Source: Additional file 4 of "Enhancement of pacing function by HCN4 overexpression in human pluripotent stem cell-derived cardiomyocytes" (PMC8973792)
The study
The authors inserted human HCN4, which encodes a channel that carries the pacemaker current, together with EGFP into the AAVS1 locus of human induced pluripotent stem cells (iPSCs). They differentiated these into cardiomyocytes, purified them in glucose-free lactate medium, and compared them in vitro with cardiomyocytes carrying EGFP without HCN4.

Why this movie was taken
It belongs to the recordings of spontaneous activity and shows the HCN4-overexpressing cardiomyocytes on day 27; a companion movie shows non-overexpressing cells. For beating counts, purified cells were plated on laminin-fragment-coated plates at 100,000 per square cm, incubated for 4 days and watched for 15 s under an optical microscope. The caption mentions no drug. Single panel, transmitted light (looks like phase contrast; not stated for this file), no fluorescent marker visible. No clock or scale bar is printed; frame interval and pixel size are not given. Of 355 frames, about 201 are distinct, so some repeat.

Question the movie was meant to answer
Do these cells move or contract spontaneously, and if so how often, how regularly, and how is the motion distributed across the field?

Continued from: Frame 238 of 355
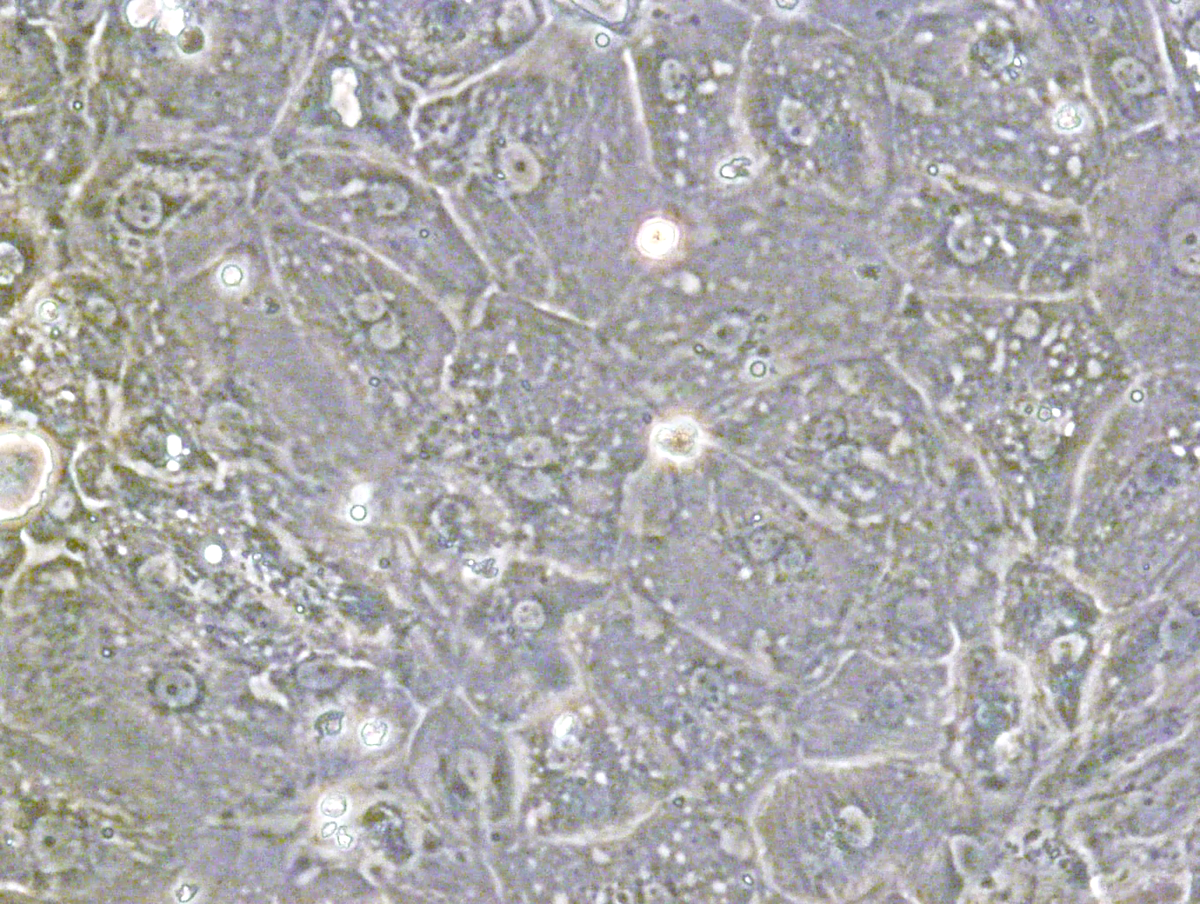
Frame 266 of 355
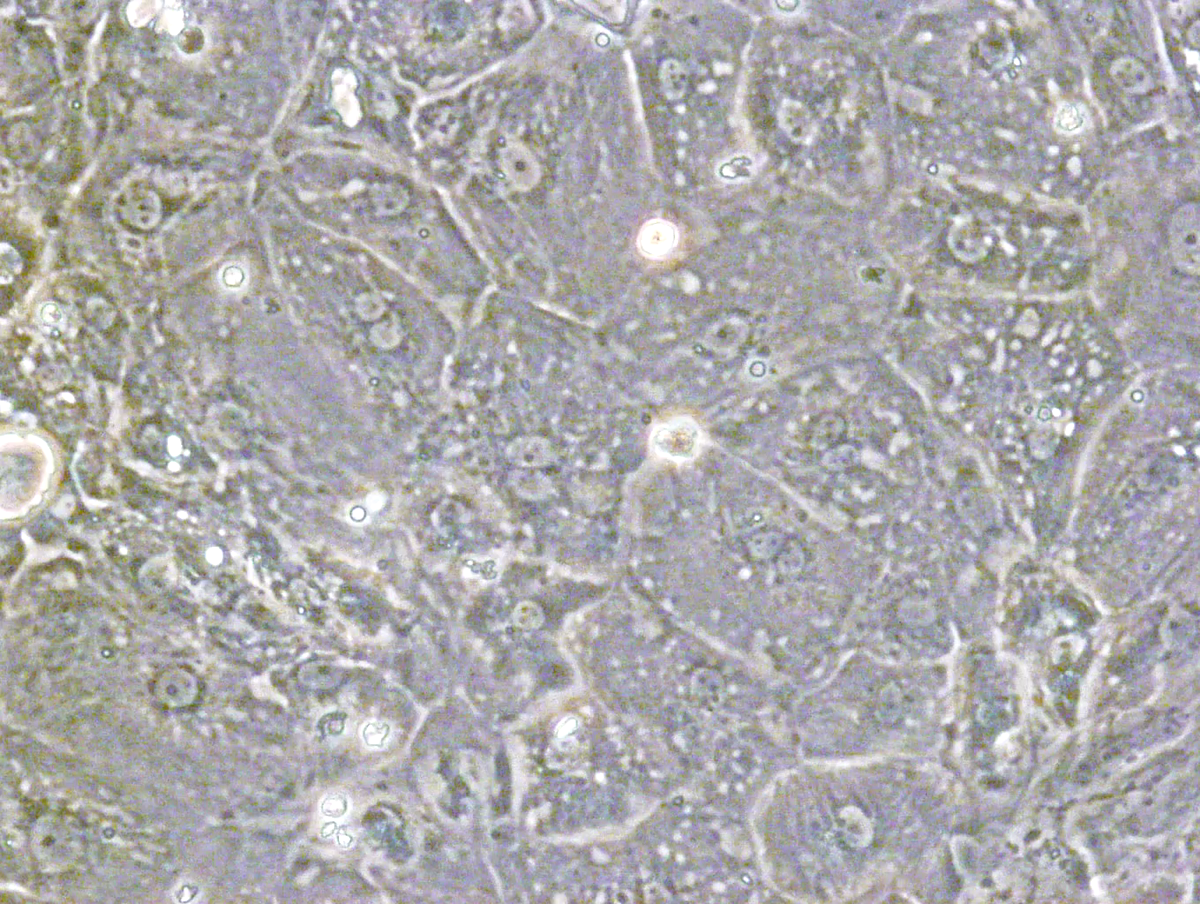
The sheet rests, then fires an eighth beat, contracted at frame 251, with a faint inward movement of granules from frame 244 that is probably its start. At frame 251 the dark-bodied cell is buckled into deep folds and the lower-right arched cell is in bright ridges. The granules of the lower-central cell have already begun to disperse, so this picture, like frame 78, falls a few frames into the beat.

The lower-left oval-nucleus cell and the top-edge cell peak later: both are more deformed at frame 257, when the upper-right cell has let its granules spread, and both still show folds at frame 264. The arched cell loosens at frame 257 and is mostly open by frame 264, as is the dark-bodied cell. The slow cells again keep separate time courses, which suggests a property of each cell, such as slow excitation-contraction coupling, weak coupling or stretch by faster neighbours.

The first contracted pictures are 39 frames apart, as a late-sampled beat following an early-sampled one would give. An interval of about 34 to 36 frames still fits, so the pace shows no drift.

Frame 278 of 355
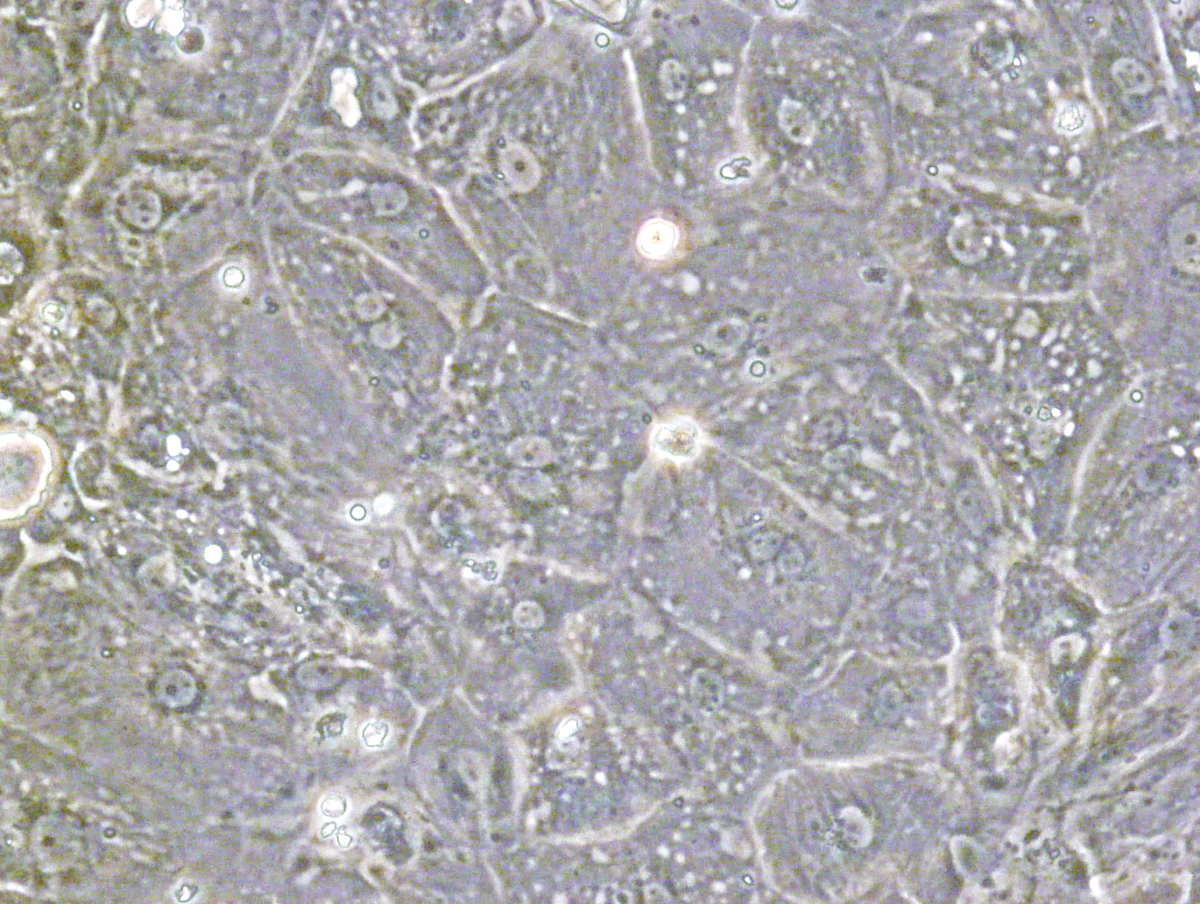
The sheet finishes relaxing from its eighth beat. By frame 270 the dark-bodied cell matches its neighbours, the lower-right arched cell has lost its bright ridges, the lower-left oval-nucleus cell has dropped the deep folds it carried at frame 266, and the top-edge cell shows its nucleus clearly. Small dark patches beside the oval nucleus persist, but they are also present at rest, so they are not leftover contraction.

The slow cells were still folded at frame 266 when the granular cells were already flat, and then reached rest within one picture step. The dark-bodied cell is flat about 19 frames after the first contracted picture, as in the third beat, which was likewise first caught some frames after onset. The time course of contraction and recoil therefore looks unchanged.

No ninth contraction is visible by frame 278, which is expected if the pacemaking cells keep their interval of about 35 frames.

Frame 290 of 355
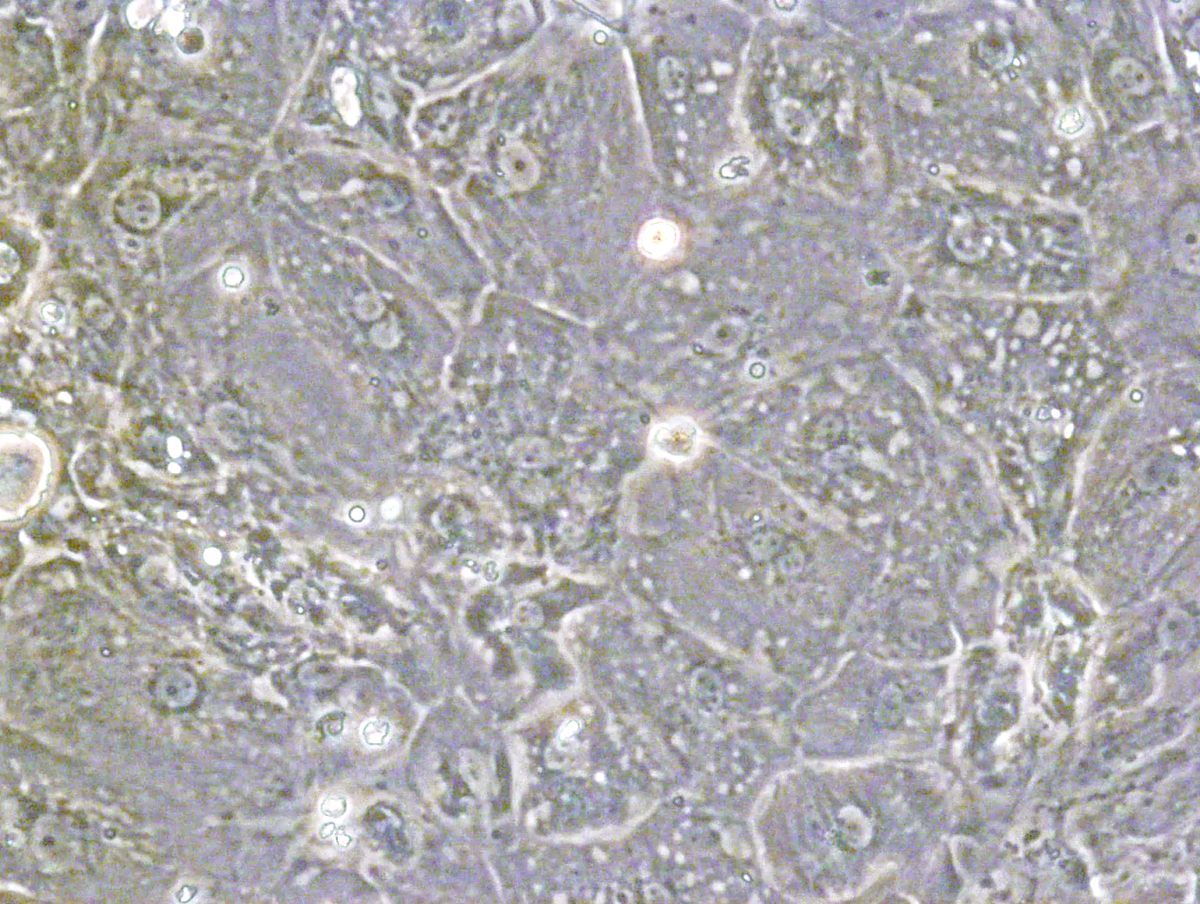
The sheet fires its ninth beat, contracted at frame 283. Granules streak inward in the upper-right and lower-central cells, and the dark-bodied cell folds beside its nucleus. The lower-right arched cell is partly folded, the top-edge cell is still nearly smooth, and the resting dark patches of the oval-nucleus cell look paler, as if neighbours stretch it. At frame 289 the granules have scattered, while the arched cell is strongly ridged, the top-edge cell has gathered its granules around its nucleus, and the oval-nucleus cell has dark folds. The dark-bodied cell has folded along its upper border too.

The granular cell directly above the upper-right one also peaks late, its contents streaking just as its neighbour relaxes. Recoil of that neighbour could help distort it, but several separated cells peak late, so a delay particular to each cell is more likely than one local pull. In other iPSC-cardiomyocyte sheets a single excitation evoked contractions after varying intervals (PMC7511828); whether electrical delay adds to it here is not seen.

Every onset since the second beat still fits a steady interval of about 34 to 36 frames.

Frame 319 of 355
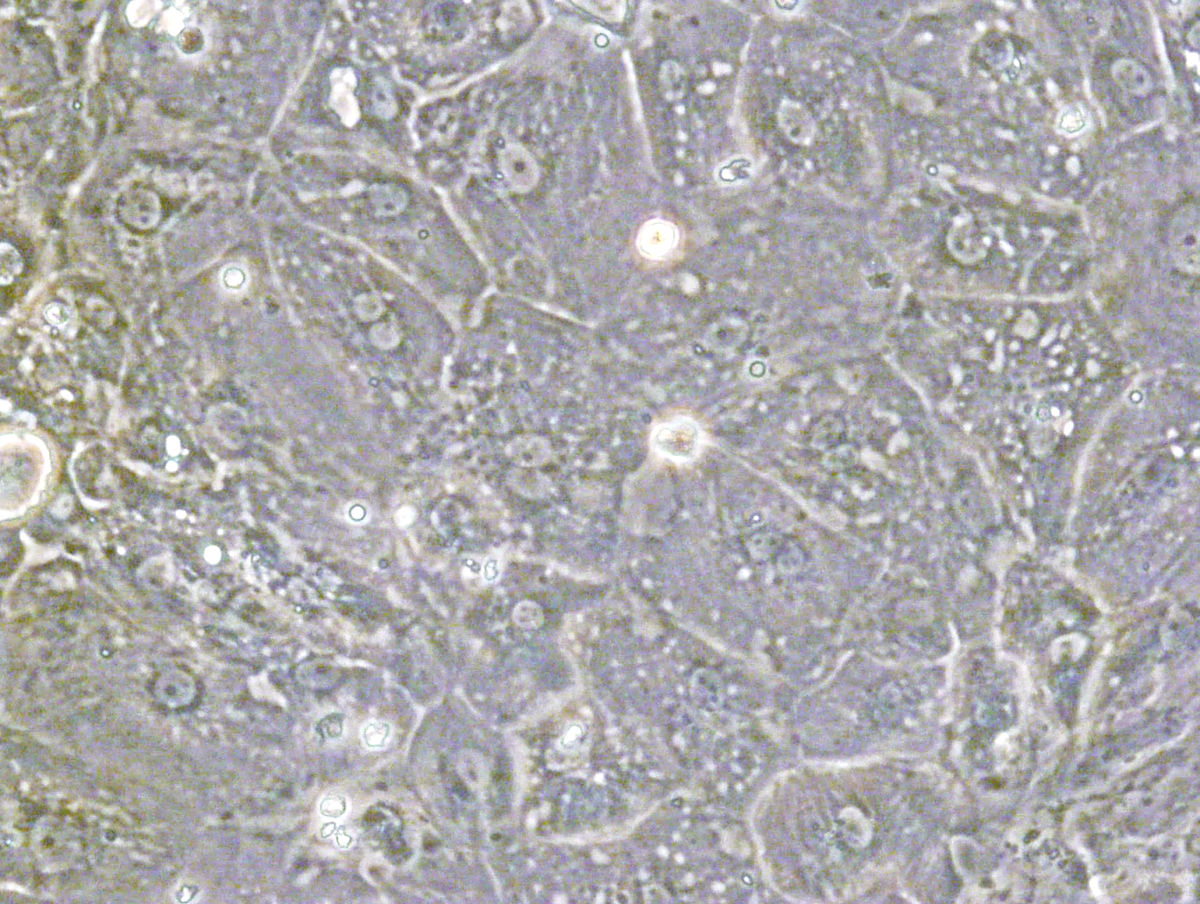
The sheet relaxes from its ninth beat and then rests. At frame 296 the dark-bodied cell keeps a softened fold and the lower-right arched cell some of its ridges, while the oval-nucleus and top-edge cells are still strongly folded. By frame 302 the dark-bodied and arched cells are nearly flat and the other two have only shallow folds, and by frame 308 all have reached rest. The long borders above the arched cell slacken into gentle curves, so its tension had probably been straightening them. The sequence is that of earlier beats, consistent with continuing calcium removal and elastic recoil at a rate characteristic of each cell.

From frame 315 granules in the left-hand granular cells and the lower-central cell shift slightly inward, and the arched cell's region stirs with them. This is probably the first movement of the tenth beat, beginning at several separated places almost together, with no single leading cell resolved. Its arrival about 35 frames after the ninth onset is the interval seen before, so the pacemaking cells have neither sped up nor slowed.

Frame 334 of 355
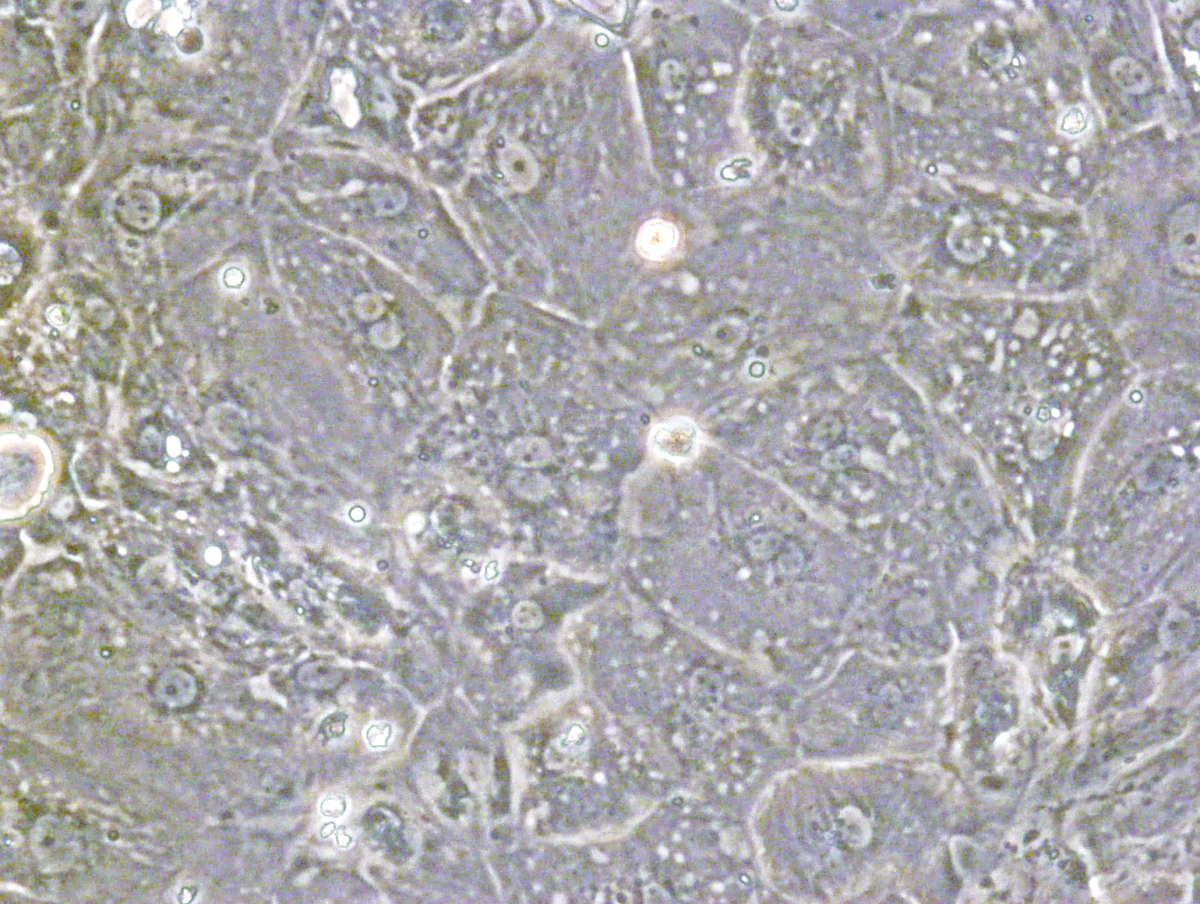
The sheet reaches its tenth contraction at frame 321. The lower-right arched cell is in bright ridges and the dark-bodied cell buckles, while the upper-right granules still streak and the lower-central ones have begun to disperse. The top-edge and oval-nucleus cells are only partly folded. As at frames 78 and 251, the picture falls a few frames into the beat, so it does not show that the arched cell was excited together with the granular cells.

By frame 328 the upper-right cell has scattered its granules, the dark-bodied cell has softened, and the arched cell is opening. The oval-nucleus cell now has dark folds beside its nucleus and still holds them at frame 334, when the dark-bodied cell is much flatter. Its slow time course beside faster neighbours again suggests a property of that cell or its coupling.

The first contracted pictures are 38 frames apart. A constant interval of about 34 to 35 frames reproduces every onset since the second beat, so the rhythm is steady to within a few per cent as far as this sampling can tell.

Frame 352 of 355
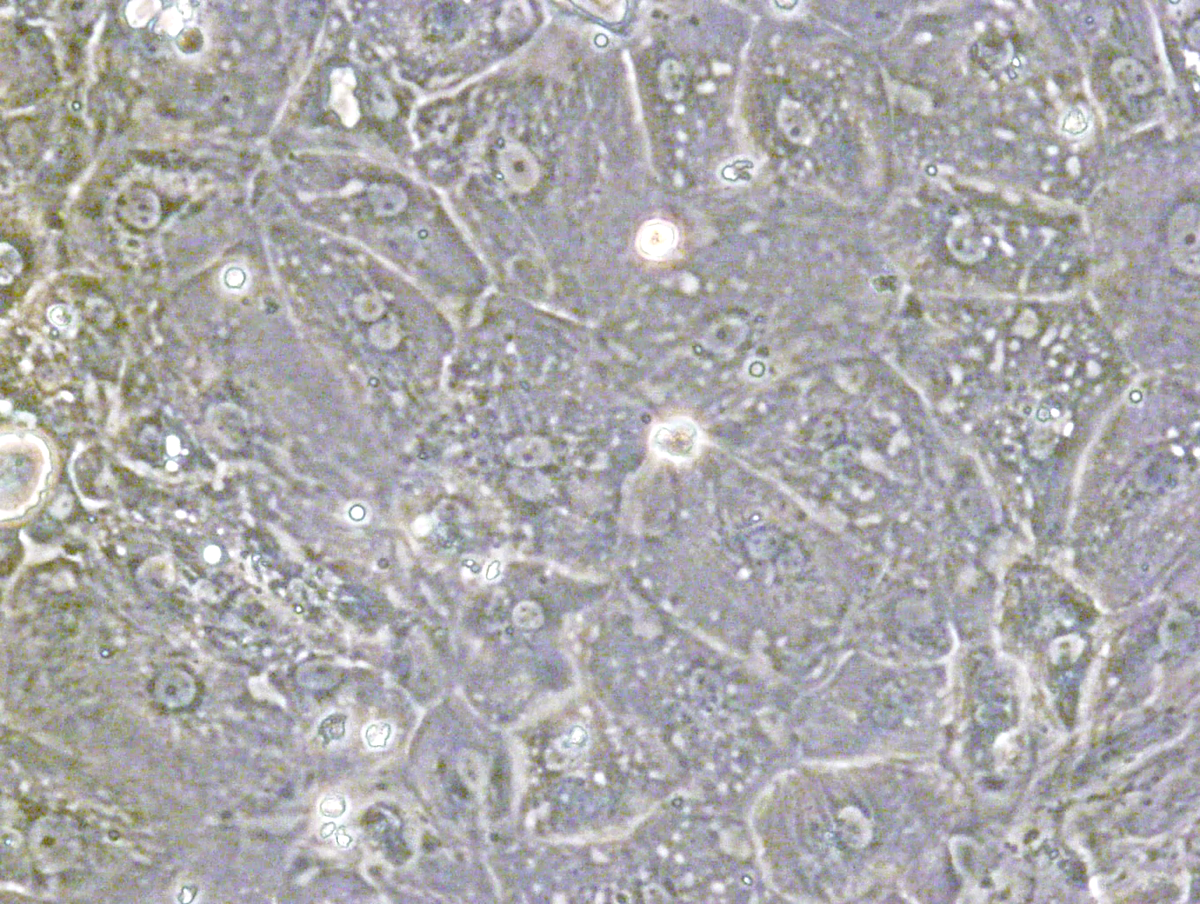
The sheet completes relaxation from its tenth beat and rests, with no eleventh contraction in the last distinct picture, first shown at frame 347. The dark-bodied cell, the arched cell, the oval-nucleus cell and the top-edge cell are all at or near their resting shapes by frame 340, about 19 frames after the first contracted picture. The oval-nucleus cell had been the most folded of them at frame 334, so it relaxes last and quickly. An eleventh beat would be due at about the end of the clip, so its absence says nothing about the pace.

Overall, these cardiomyocytes beat spontaneously ten times, about every 34 to 35 frames, with no irregularity that the sparse sampling can resolve. Each beat runs through the same order: granular cells shorten first, the dark-bodied and arched cells peak a few frames later, and the top-edge and oval-nucleus cells later still. Such a fixed order fits one pacemaking source exciting the whole sheet, with each cell contracting at its own speed. If the movie spans 15 s, the rate is roughly 40 beats per minute; HCN4's contribution needs the companion movie.

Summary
These iPSC-derived cardiomyocytes form an attached sheet that excites and shortens repeatedly without visible migration. Ten contractions occur, first visible at frames 2, 39, 78, 110, 142, 180, 212, 251, 283 and 321. The recording delivers a new picture only about every six frames, about 55 in all, so each beat is caught at a slightly different stage. Placed in order, these stages form one repeated sequence. Granular cells pull their granules toward their nuclei first; the dark-bodied and lower-right arched cells peak about one to two frames later, the top-edge cell about six frames later, and the lower-left oval-nucleus cell about ten. Most of the field starts moving within about four frames, consistent with gap-junctional spread. Relaxation takes much longer than onset, consistent with calcium removal and elastic recoil, and the cells return nearly to their starting shape (frames 168 and 347).

In cardiomyocytes generally, HCN4 current helps depolarize the membrane during the pause, after which calcium entry and release drive myofilament shortening. Voltage, calcium and HCN4 itself are not visible here, so that mechanism is inferred.

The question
The movie largely answers it. The cells contract spontaneously: ten beats, about 34.5 frames apart. If 355 frames span 15 s, an assumption, that is about 41 beats per minute. The rhythm is regular: the 32- to 39-frame gaps between first contracted pictures come from sparse sampling, and the intervals estimated from the shape of each beat lie between about 34 and 35 frames. Motion involves widely separated cells but unequally: the dark-bodied, arched and granular cells deform strongly, many flat cells little. Frames 38 to 39 and 179 to 180 show onsets; frames 212 to 219 show early and late cells. The companion movie of cells without added HCN4, with the same picture spacing, shows only four beats, about 96 frames apart. If both play at the same speed, the HCN4 cells beat about 2.8 times as often, which fits added pacemaker current. One field of each cannot prove the cause.

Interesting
First, the apparent irregularity is an illusion of sampling. Gaps of 32 and 38 frames, an arched cell that seems to lag in some beats and not in others, and a dark-bodied cell that seems to release early or late all follow from the moment at which each beat is caught. I am confident of this; a faster recording of the same sheet would test it.

Second, the order of peak shortening is the same in all ten beats, so the delays belong to the cells or their connections. I am confident of the order, less of its cause: in other iPSC-cardiomyocyte sheets, one travelling excitation evoked contractions after varying intervals (PMC7511828), but weak coupling is also possible. Voltage and calcium imaging together, then connexin-43 staining, would separate these.

Third, the oval-nucleus cell looks smoother just as its neighbours shorten (frames 39, 142, 212 and 283) and folds only as they let go. It may first be stretched by faster cells. Confidence is moderate; traction measurement with calcium imaging, or isolating the cell from its neighbours, would test it.

